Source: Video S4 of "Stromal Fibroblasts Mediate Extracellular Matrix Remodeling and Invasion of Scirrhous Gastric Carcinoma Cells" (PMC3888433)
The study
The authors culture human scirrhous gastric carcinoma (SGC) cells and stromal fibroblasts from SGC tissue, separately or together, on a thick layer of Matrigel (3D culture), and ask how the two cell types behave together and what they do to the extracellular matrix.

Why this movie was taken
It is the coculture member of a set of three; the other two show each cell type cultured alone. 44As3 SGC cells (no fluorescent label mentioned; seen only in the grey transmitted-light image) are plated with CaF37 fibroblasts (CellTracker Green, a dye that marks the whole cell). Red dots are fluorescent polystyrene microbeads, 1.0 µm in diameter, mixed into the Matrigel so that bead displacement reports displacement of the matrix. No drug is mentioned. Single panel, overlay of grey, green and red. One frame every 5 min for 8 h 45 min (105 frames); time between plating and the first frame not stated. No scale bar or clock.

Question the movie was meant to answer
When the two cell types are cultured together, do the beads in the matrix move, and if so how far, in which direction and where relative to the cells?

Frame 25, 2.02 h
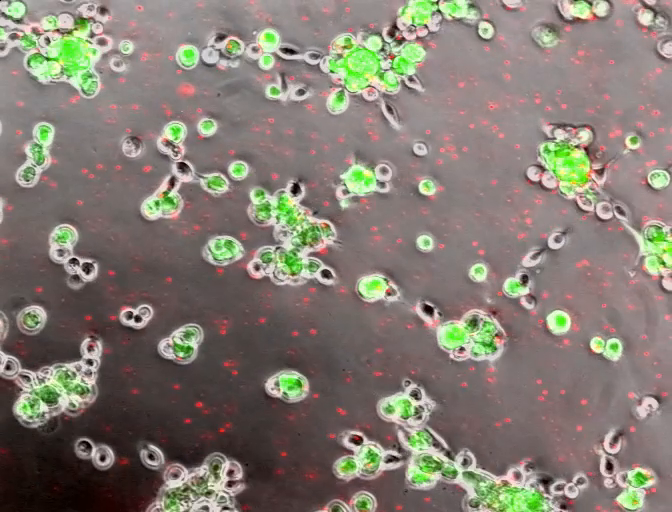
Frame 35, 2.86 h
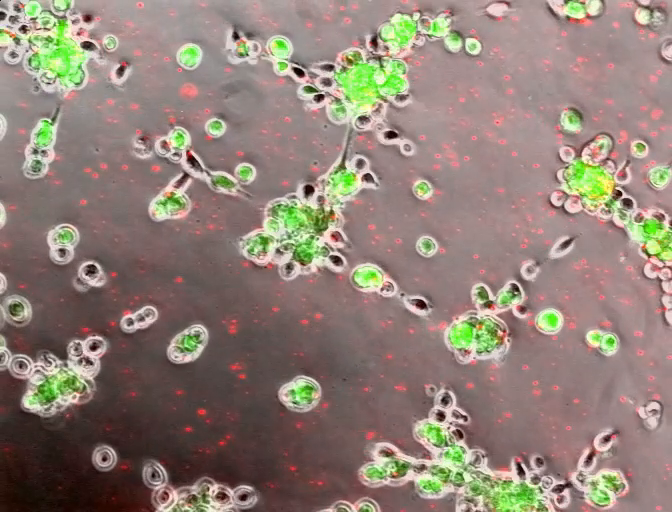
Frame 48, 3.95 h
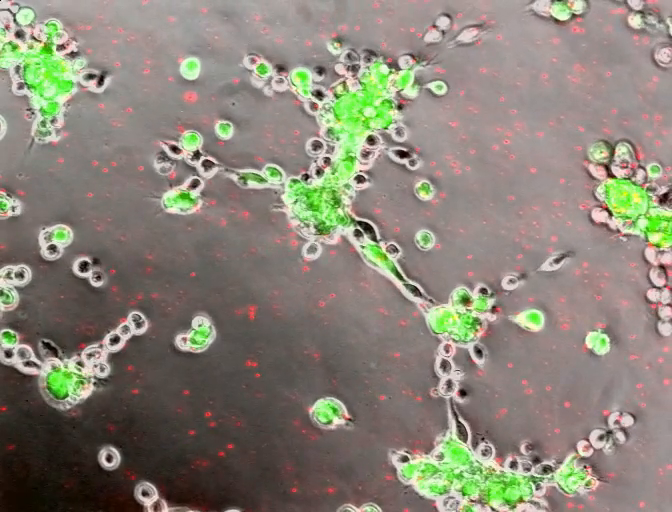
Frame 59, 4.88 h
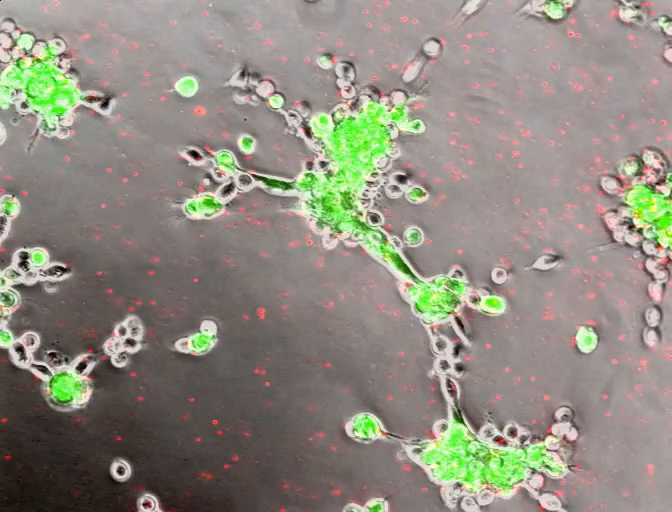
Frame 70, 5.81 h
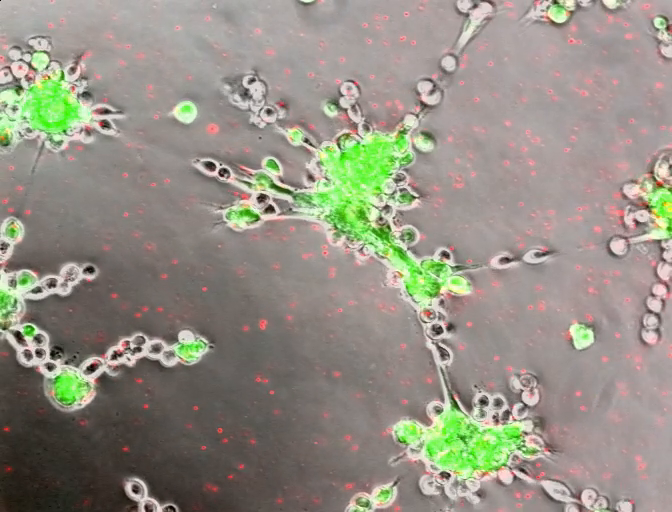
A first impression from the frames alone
Unlabelled cells often span a gap first and fibroblast processes then take over the route. Seen: dark unlabelled spindles occupy the gap toward the lower-right aggregate (frames 25-36) before the fibroblast behind them elongates there (39-48). The lower bridge begins as an all-unlabelled file (42-48) and later contains a labelled cone and process (57 onward). At left an unlabelled file reaches an isolated labelled clump (about 57-66). Established: in other carcinoma models fibroblasts can lead carcinoma cells through matrix. Inference: here the order may be reversed, with presumed carcinoma cells as pioneers and fibroblasts as later load bearers, which could help explain why both types are needed. The upper bridge is a possible exception because its process grows from a fibroblast-containing clump.

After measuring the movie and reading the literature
Cancer cells before fibroblasts in one gap
In one of five gaps watched, dark cancer cells lay between two fibroblast groups for about an hour before a fibroblast stretched along the same line, but four of four fibroblast links scored in a second movie crossed gaps with no cancer cells in them, so there is no general order.

Mixed on Matrigel, gastric carcinoma cells and stromal fibroblasts gather into clumps that link up and fuse. The first reader proposed that carcinoma cells span a gap first and fibroblasts then take over the route.

The causal test, blocking carcinoma protrusion, cannot be run on these movies, and the one available two-colour comparison came out against the claim. In S1, four of four fibroblast links that I scored grew across gaps with no carcinoma file in them; the one measured gap had no green in five of five frames, against 0.30-0.86 on a carcinoma-chain control. Three of three carcinoma chains showed no visible takeover. Fibroblasts cultured alone also merge clumps.

In the main movie the full order holds in one of five gaps. Between a round labelled fibroblast and the lower-right aggregate, dark spindles lie for more than an hour. From about frame 39 the fibroblast stretches along the same line and its label fills the gap by frame 53. The gap had widened from 66 to 82 px while only spindles were there, and closed from 79 to 12 px once the fibroblast elongated. That the fibroblast pulls is inferred; force was not measured.

The lower bridge fits partly: an unlabelled file gains a labelled cone at its base, but the middle stays mostly unlabelled until the gap collapses. At left, the labelled clump comes to meet the file, and no labelled process is seen along it to the end. The two other gaps are crossed by processes from labelled cells.

The dye limits all of this. Some fine strands in fibroblast-only culture show no green above background, and the process marked in Fig 2A has a red excess of 1-3 against 62 in the body. A fine fibroblast process under a file of dark cells would be missed, and red coverage in S1 proved non-specific. The dark spindles themselves are not dim fibroblasts (0.9 against 155).

The paper reports both ingredients, fibroblast protrusions that draw clusters together and carcinoma chains, often on those protrusions. Carcinoma cells alone form cords in Fig S2A. A later paper describes cancer cells migrating on fibroblast protrusions. What is left as new is the order in one gap, which does not support a rule. Membrane-labelled fibroblasts with labelled carcinoma cells, scored gap by gap, would settle whether the spindles ever guide fibroblasts.

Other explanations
(a) A label-blind fibroblast process is already there and the carcinoma cells sit on it (the paper's wording); 0.35 for at least one cited bridge, overlapping with the best explanation. For: a fibroblast-only strand in S3 gives G-B -1.4 against background -1.0 to 0.9, a spike 0.1 against -0.9 to 0.8, and the Fig 2A process in S1 gives R-B 1.0-3.3 against 62 in the body. Some S3 strands may be matrix folds. Against: other processes do show (S3 neck 7.0, main 7.1 and 47.5), and no continuous phase strand reaches the target aggregate in gap 1 at f25-36.
(b) Carcinoma cells are needed as pioneers; 0.05. For: gap 1. Against: 4 of 4 S1 links, 2 of 5 main-movie gaps, S3.
(c) Dark spindles are poorly labelled fibroblasts; 0.05. Against: spindle G-B 0.9 and round dark cell 0.0 vs 155 in a fibroblast body; same-shaped spindles carry the 44As3 dye in S1.
(d) Display, drift or compression artefact; below 0.05 for gap 1, where phase and colour agree over more than 10 frames.

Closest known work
PMC3888433 (source, opened): nearest; same cells, chains and protrusions described. Left as new: only the time order in one gap.
PMC6342997 (passages opened): cancer cells adhere to and migrate on elongate fibroblast protrusions in collagen; same two-cell relation, opposite implied order.
PMC4695876 (passages opened; review): both types extend long protrusions and associate; fibroblasts lead invasion in squamous and scirrhous models; no carcinoma-first bridge order in those passages.
PMC4782997 (search abstract only): fibroblasts lead adenoid cystic carcinoma cells along tracks.
PMC10483614 (search abstract only): cancer clusters coalesce through protrusions and multicellular outgrowths.

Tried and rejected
Continuous faint label in gap 1 before f37: none found beyond the fibroblast edge, but the dye misses fine processes. Dark spindles as dim fibroblasts: rejected. Red coverage in S1 as a takeover readout: rejected as non-specific. S5 scoring: too dense. Centroid distances after merging (gap 1 from f53, lower bridge throughout): not used, because the tracked components change.

